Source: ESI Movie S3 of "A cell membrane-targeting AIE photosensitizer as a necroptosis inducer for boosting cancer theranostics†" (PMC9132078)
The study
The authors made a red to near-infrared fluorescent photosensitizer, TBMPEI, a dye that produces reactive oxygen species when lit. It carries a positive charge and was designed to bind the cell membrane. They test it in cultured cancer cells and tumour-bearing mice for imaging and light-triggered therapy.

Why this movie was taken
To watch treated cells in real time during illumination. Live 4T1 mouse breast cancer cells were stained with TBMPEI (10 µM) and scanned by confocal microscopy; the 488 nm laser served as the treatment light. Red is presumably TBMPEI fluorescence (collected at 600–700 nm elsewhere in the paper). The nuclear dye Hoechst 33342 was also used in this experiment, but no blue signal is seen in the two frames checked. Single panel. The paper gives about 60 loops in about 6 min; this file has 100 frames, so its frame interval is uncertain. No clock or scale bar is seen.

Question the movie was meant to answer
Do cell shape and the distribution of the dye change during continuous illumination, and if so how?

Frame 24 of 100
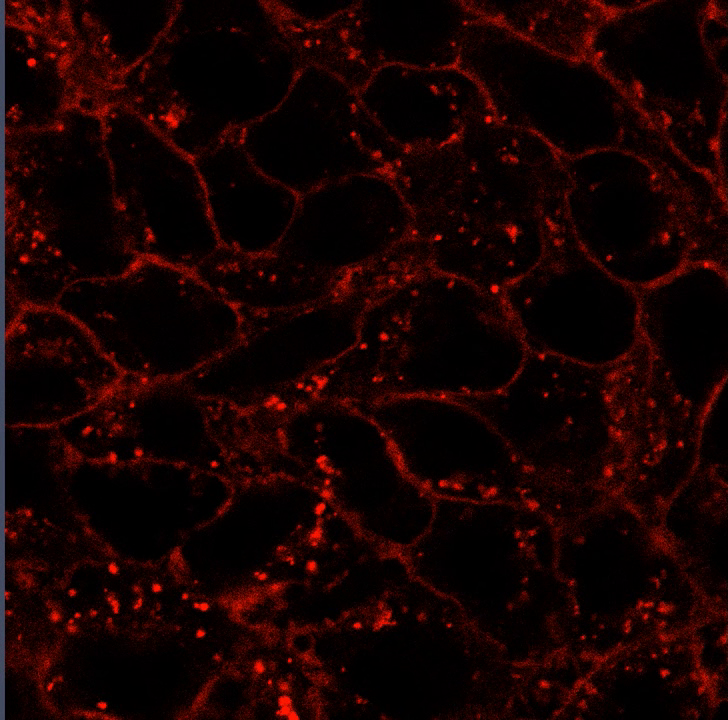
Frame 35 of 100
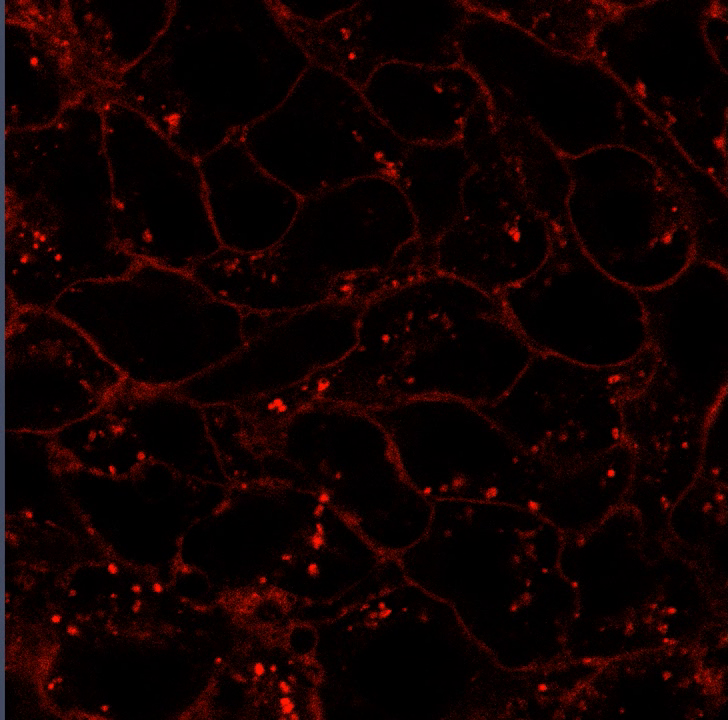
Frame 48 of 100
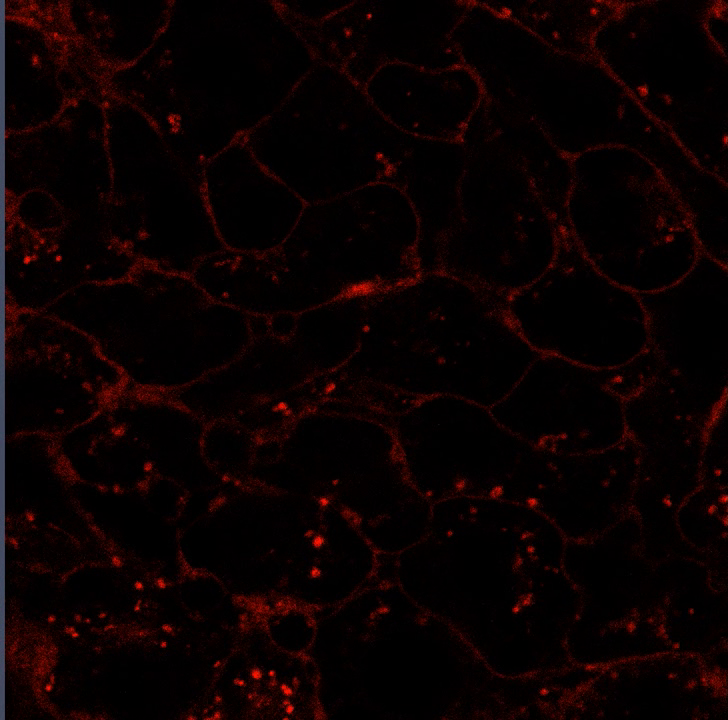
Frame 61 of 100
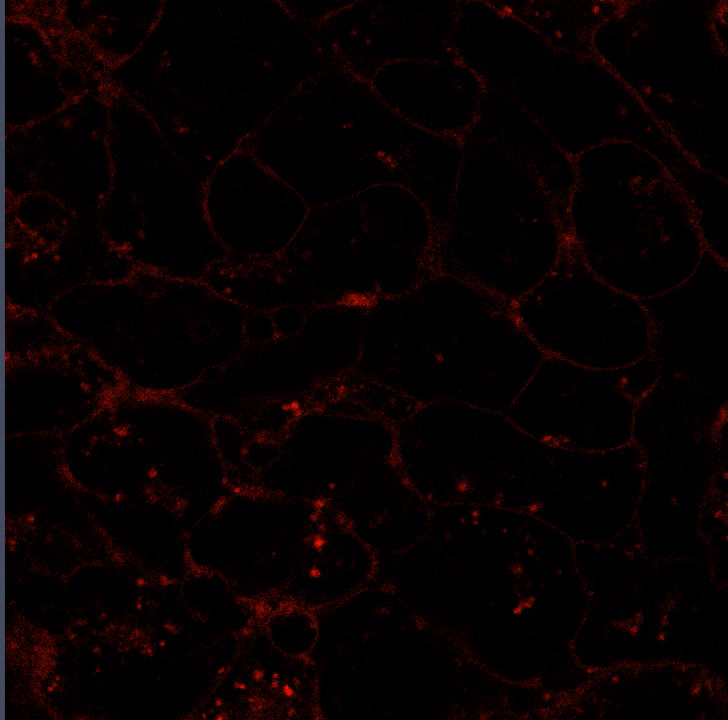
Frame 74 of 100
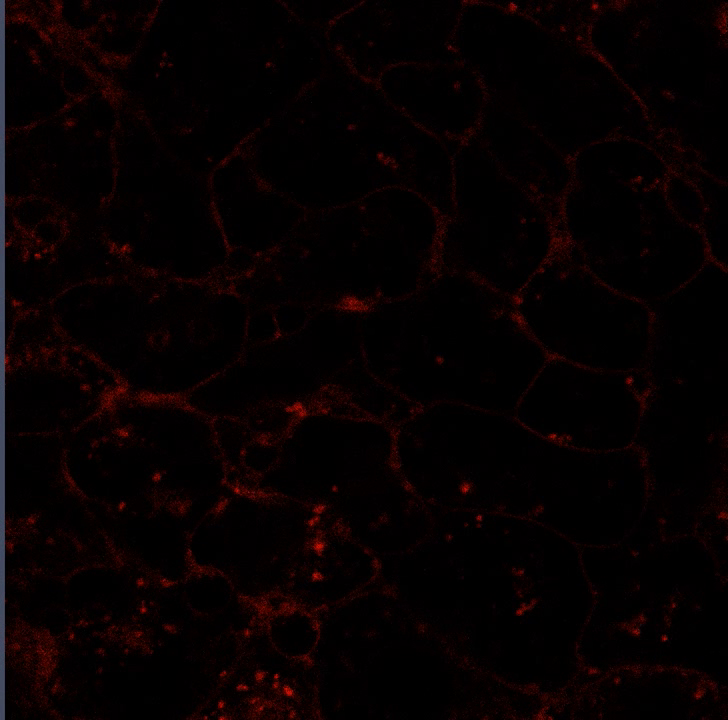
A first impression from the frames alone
A rounded pocket inflates over several frames, then is replaced by a straight wall within about three frames. Seen: the nearly straight border at frames 29-37 bows by frame 40 and is a closed round profile edged with TBMPEI from frame 43 to 51. At frame 54 the profile is gone and a straight contact runs where its inner side was; that contact then persists to the end. Growth is slow and loss is abrupt. In other cells, bleb retraction driven by a rebuilt actin cortex is usually gradual, so the asymmetry suggests bursting, pinching off, or a pressure balance between two cells that flips suddenly. A tilt out of the section remains possible, but neighbouring contacts show no comparable jump in these frames.

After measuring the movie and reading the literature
A swollen pocket between cells shrinks suddenly
In one light-damaged sheet of dye-stained cancer cells, a pocket between neighbours swells slowly and then loses about a third of its visible area from one frame to the next, and three of six later-jumping cells that were measured also shrink in a clear single step; what causes the release was not tested.

What is missing comes first. These movies have no entry dye, z-stack or actin label, and there is only one treated field. The cause of the event is therefore untested.

The event itself is real. Between two 4T1 cells and above a third, a nearly straight contact bows left from about frame 25 and by frame 43 encloses a rounded pocket. Its wall travels about 23 px in 25 frames. Between frames 51 and 52 the same wall jumps back 9 px at mid-height, then creeps another 11 px over about 20 frames. Pocket area falls from 2335 to 1628 px2, with the caveat that the tracing seed moved 3 px at that frame. Contrary to the first reader, the wall is not exchanged, the loss takes one frame, and a narrower compartment remains to the end.

Artefact is unlikely. The whole field shifts only 0.2 px and frame 52 is not a periodic codec frame. The transmitted-light and Hoechst movies show the same field, and both contain the step. Transmitted-light structures at the wall move about 8 px sideways, which argues against a tilt. The control without photosensitizer shows no comparable jump, although it is shorter and lacks a membrane dye.

Is it general? Only in part. I traced six cells chosen because they jumped later. Three show a clear single-step loss of 6, 13 and 19%. Two are unclear and one shows no step. No unselected cells were measured.

Mechanism: sudden release of a stretched or pressurised pocket fits slow growth, fast recoil and creep. But the movement is lopsided. The left cell's contents move toward the pocket, while the lower cell moves away from it by 2-4 px, and small shifts persist 125-150 px off. A simple collapse would not predict the lower cell's motion; a lost attachment or a push from the left cell would. I therefore put rupture with fluid loss at only about 35%. Drainage is also open, because neighbour areas were not measured. Pinching off is disfavoured because the compartment persists.

The source paper reports swelling and loss of membrane integrity. In the passages, Fig. 4 and supplementary pages S7-S8 that I opened, it does not describe or plot sudden shrinkage. The nearest opened work is PMC5732807, where photoimmunotherapy makes cells swell, sometimes bleb, and burst within minutes. This is a new case of a known kind. What may be new is a single-frame recoil within a confluent sheet, registered by neighbours, seen in one pocket and clearly in three of six selected cells.

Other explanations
1) Recoil after loss of an adhesion or tether near the pocket's lower vertex (about 30%). For: the lower contact snaps down about 5 px and the lower cell moves down, away from the pocket; creep follows. Against: no tether or break is seen. 2) Drainage into the parent cell or a change of height at constant volume (about 15-20%). For: single section, volume not measured. The left cell must take up area across the shared wall; neighbour areas were not measured at 52, so this is not excluded. 3) Pressure rise or forward push from the left cell (about 10%). For: its contents and nucleus move right and the lower cell is pushed down. Against: an abrupt rise seems less likely than an abrupt loss (inference only). 4) Cortex-driven retraction (under 10%): half the recoil is in one frame, but the frame interval is uncertain. 5) Tilt or focus slip (under 5%): global shift 0.2 px and in-plane motion in DIC. 6) Splice, codec or bleaching (under 2%): same step in DIC and Hoechst. These overlap, so they do not sum to 100%.

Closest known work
Nearest opened: PMC5732807 (passages): near-infrared photoimmunotherapy; cells swell, some bleb, then rupture within minutes, at the peripheral free edge near the adhesion site. Same: light-driven membrane damage, swelling, blebs, sudden end. Differs: antibody dye, phase imaging of cell volume, rupture reported as such. PMC9132078 (source, passages opened): swelling and membrane loss, no stepwise shrinkage found. PMC9561775 (passages opened): membrane photosensitizer TBD-3C, swelling and large membrane bubbles; no sudden bubble loss in the passages read. PMC10657445 (opened, keywords gave no match; abstract): swelling activates NINJ1 in regulated necrosis. PMC5354669 (abstract only): swelling and bursting by water influx. Left as possibly new: one pocket's single-frame recoil inside a confluent sheet, registered by neighbouring contacts and nuclei, plus three cells with clear steps.

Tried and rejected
Results against or weakening the reading: cell F shows no step and D and E are unclear; the lower cell moves away from the pocket; the upper nucleus fades gradually without a step. Seeded watershed areas leaked and jumped at random for most seeds, including the pocket, and are not used. Red/DIC coincidence (116 tiles in frames 48-83 against 0-23 at shifted lags) counts overlapping, clustered tiles, not 116 events. Red jumps without a DIC partner: periodic frames 37, 49, 61, 85 and 97 (discarded as codec) and also 67 (4 tiles) and 74 (3 tiles), which are unexplained. Frame 73 is itself a periodic frame; a strong DIC jump at 72 supports a real change there. Rejected: exchange of one wall for another. Hoechst fading was not used as a lysis marker, as bleaching and focus are uncontrolled. Not run: fixed-seed pocket area, neighbour areas at 52, and areas of unselected cells.

